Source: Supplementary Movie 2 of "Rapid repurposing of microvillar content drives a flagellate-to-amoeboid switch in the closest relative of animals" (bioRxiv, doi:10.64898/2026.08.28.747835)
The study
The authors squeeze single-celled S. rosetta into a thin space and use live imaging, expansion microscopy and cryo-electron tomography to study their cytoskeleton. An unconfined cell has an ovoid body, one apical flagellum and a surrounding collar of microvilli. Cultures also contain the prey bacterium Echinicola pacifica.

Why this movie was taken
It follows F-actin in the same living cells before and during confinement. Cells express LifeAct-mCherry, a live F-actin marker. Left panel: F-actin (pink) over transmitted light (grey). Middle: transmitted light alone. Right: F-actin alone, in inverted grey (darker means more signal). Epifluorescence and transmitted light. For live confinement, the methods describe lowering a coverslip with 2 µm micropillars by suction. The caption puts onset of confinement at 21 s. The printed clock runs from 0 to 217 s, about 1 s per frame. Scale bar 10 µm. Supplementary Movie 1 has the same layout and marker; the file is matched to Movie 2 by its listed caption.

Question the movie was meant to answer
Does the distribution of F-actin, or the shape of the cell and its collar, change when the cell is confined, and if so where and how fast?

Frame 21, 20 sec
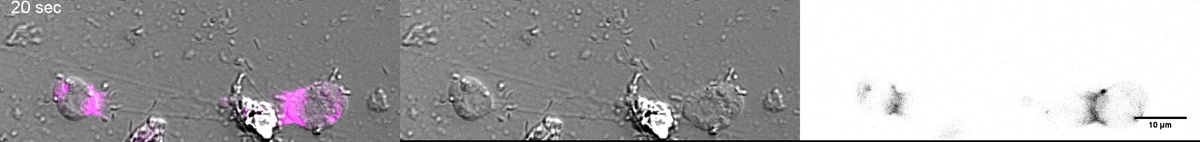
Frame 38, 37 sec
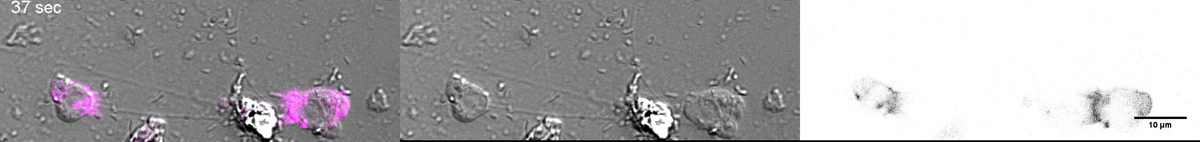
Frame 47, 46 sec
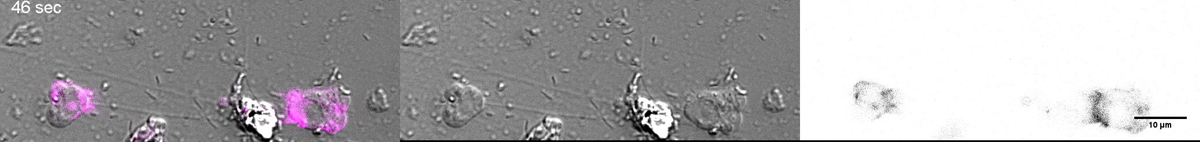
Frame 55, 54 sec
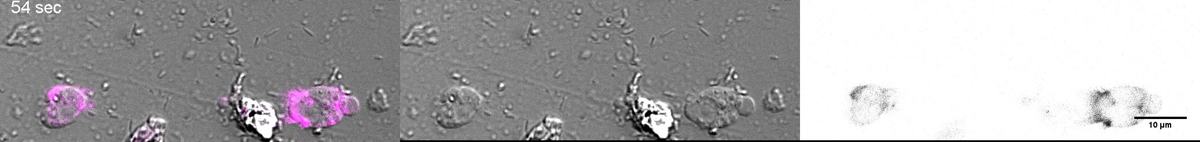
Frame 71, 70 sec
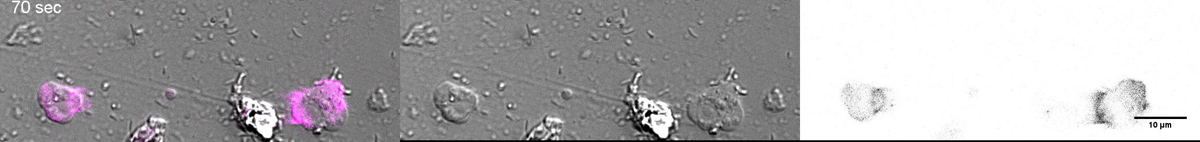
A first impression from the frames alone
Collar actin is lost while cortical actin builds and blebbing begins, so the two remodelling steps overlap. Seen: after flattening, LifeAct beyond the larger cell's apical edge falls by about half by 38 s and to about a quarter by 70-80 s. Rear and flank signal strengthens from the first seconds, and the first LifeAct-poor bleb appears near 28 s, while the splayed collar base is still bright. Known: microvilli contain bundled actin, and confined S. rosetta can become blebbing amoeboid cells. Inference: the cell does not need to finish collar resorption before it has a cortex able to contract. Collar actin may be one source of that cortex, but no filaments are traced and a cytoplasmic pool could suffice.

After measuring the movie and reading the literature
Collar actin shrinks while the cell cortex forms
When this single-celled relative of animals is squeezed, actin in its feeding collar declines over about a minute while an actin layer forms around the body and the cell starts to bleb; the paper's own movie legend already says collar loss and cortex formation go together.

Two limits come first. The test of whether collar actin becomes cortex needs tagged collar actin; it cannot be run on these movies, and the authors' attempt failed because tagged actin did not enter microvilli. And my rim measurement on the ionomycin movie was negative, although a partial rim is visible by eye.

A squeezed S. rosetta cell gives up its collar and becomes a blebbing amoeboid cell. In 3 of 3 confined cells seen, a bright collar zone, a body rim and a first protrusion are present together. Collar loss could be measured with a tracked edge in one. There, LifeAct lies about 1 µm to the right of DIC and the apical edge recedes. Corrected for both, exposed collar signal is 75% of its post-flattening value at 26-28 s, 69% at 36-38 s, 43% near 60 s and 33% at 80 s; assuming shifts of 2-9 px changes these little. The reader's half and quarter come only from a fixed line. Rear signal rises 1.8-fold by 36-38 s and 2.7-fold by 70 s. The upper rear rim brightens 2.8-fold by 36-38 s, but returns to its starting level at 49-52 s before rising again, so it cycles with blebs. Total signal changes by about 10%, so bleaching is not the cause. The first rear bulge is at frames 29-31.

The smaller cell forms its rim later, by frames 44-56, with its apical band still bright. In Movie 1 the rim is 2.5 times the interior at frame 21 while most collar-zone signal remains; that zone then falls about tenfold by frame 60. The rim appears at the refocus step, so flattening cannot be excluded for its first second.

Seen: overlap in time. Untested here: source and contractility. Rear gain, about 35k units, exceeds exposed-collar loss, about 14k, so another apical or body pool must add. The paper's support is ERM1 relocation and ablation, filaments running from microvilli into cortex and bundles under the membrane.

This movie's legend names concomitant reabsorption and cortex formation until 80 s; Fig. 3A-B illustrate and plot it, and Fig. 1L-M shows bleb, cortex and residual microvilli in one cell. The 2021 eLife paper already had protrusions within seconds while microvilli persisted. The finding is right in kind, overstated in size, and not new; one cell's time course remains.

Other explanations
1. Body actin polymerises at the cortex independently of collar loss. For: kikGR-actin sits in the body, not microvilli; rear gain exceeds exposed-collar loss. Against: ablated survivors make no cortex, though few survive and papain may harm cells. As sole source 20%; as contributor likely.
2. Flattening and focus reveal a pre-existing rim. For: rim appears at the refocus step in Movie 1 and Movie 2's larger cell; no soluble control in these movies; my Movie 6 rim test was negative. Against: rear signal keeps rising in Movie 2 after focus settles; the smaller cell's rim comes 20-35 s later; paper finds no cortex in SIM, U-ExM or high-pressure-frozen flagellates. As main cause 7%.
3. Bleaching or display scaling. Against: total and background steady. Under 3%.
4. Edge recession and panel displacement. Real, explains the first reader's low fractions; about two-thirds of collar signal is still lost after correction.
5. Bleb cytoplasm or autofluorescent vacuoles counted as cortex. May affect rear totals and the smaller cell's early patch (a check shows red vacuoles); does not fit the thin upper rim at 36-38 s.

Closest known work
Nearest: source preprint 10.64898/2026.08.28.747835 (opened): same movie, same conclusion; only the edge-corrected single-cell time course is missing.
PMC7895527, Brunet et al. 2021 eLife (opened in passages): same species and confinement; protrusions within seconds while microvilli 'initially persisted', then scattering and resorption over minutes; blebs start F-actin-free. Blebbing before collar loss was therefore in print. Differs: it described a cortex in flagellates (the preprint blames immobilisation), and the passages read do not link collar actin to cortex.
PMC10018140 (not opened, abstract): Salmonella-driven brush-border effacement with actin remodelling; other cell and trigger.
Left as new: numbers for one cell.

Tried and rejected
Automated DIC rear edge returned 367 px in every frame: discarded, bleb onset read by eye. Totals in frames 1-13 are invalid (negative left-cell values, raised background), so no pre-confinement collar baseline is used in Movie 2. Equal panel alignment rejected. 'Half by 38 s, quarter by 70-80 s' rejected as a fixed-line result. Smaller-cell fixed bands uninformative. Movie 1 rim mask unreliable after frame 22, and Movie 6 rim mask found no rim although one is partly visible by eye; a mask that includes blur and collar base is a likely reason but was not tested. Interior values missing at three times where the mask was empty.

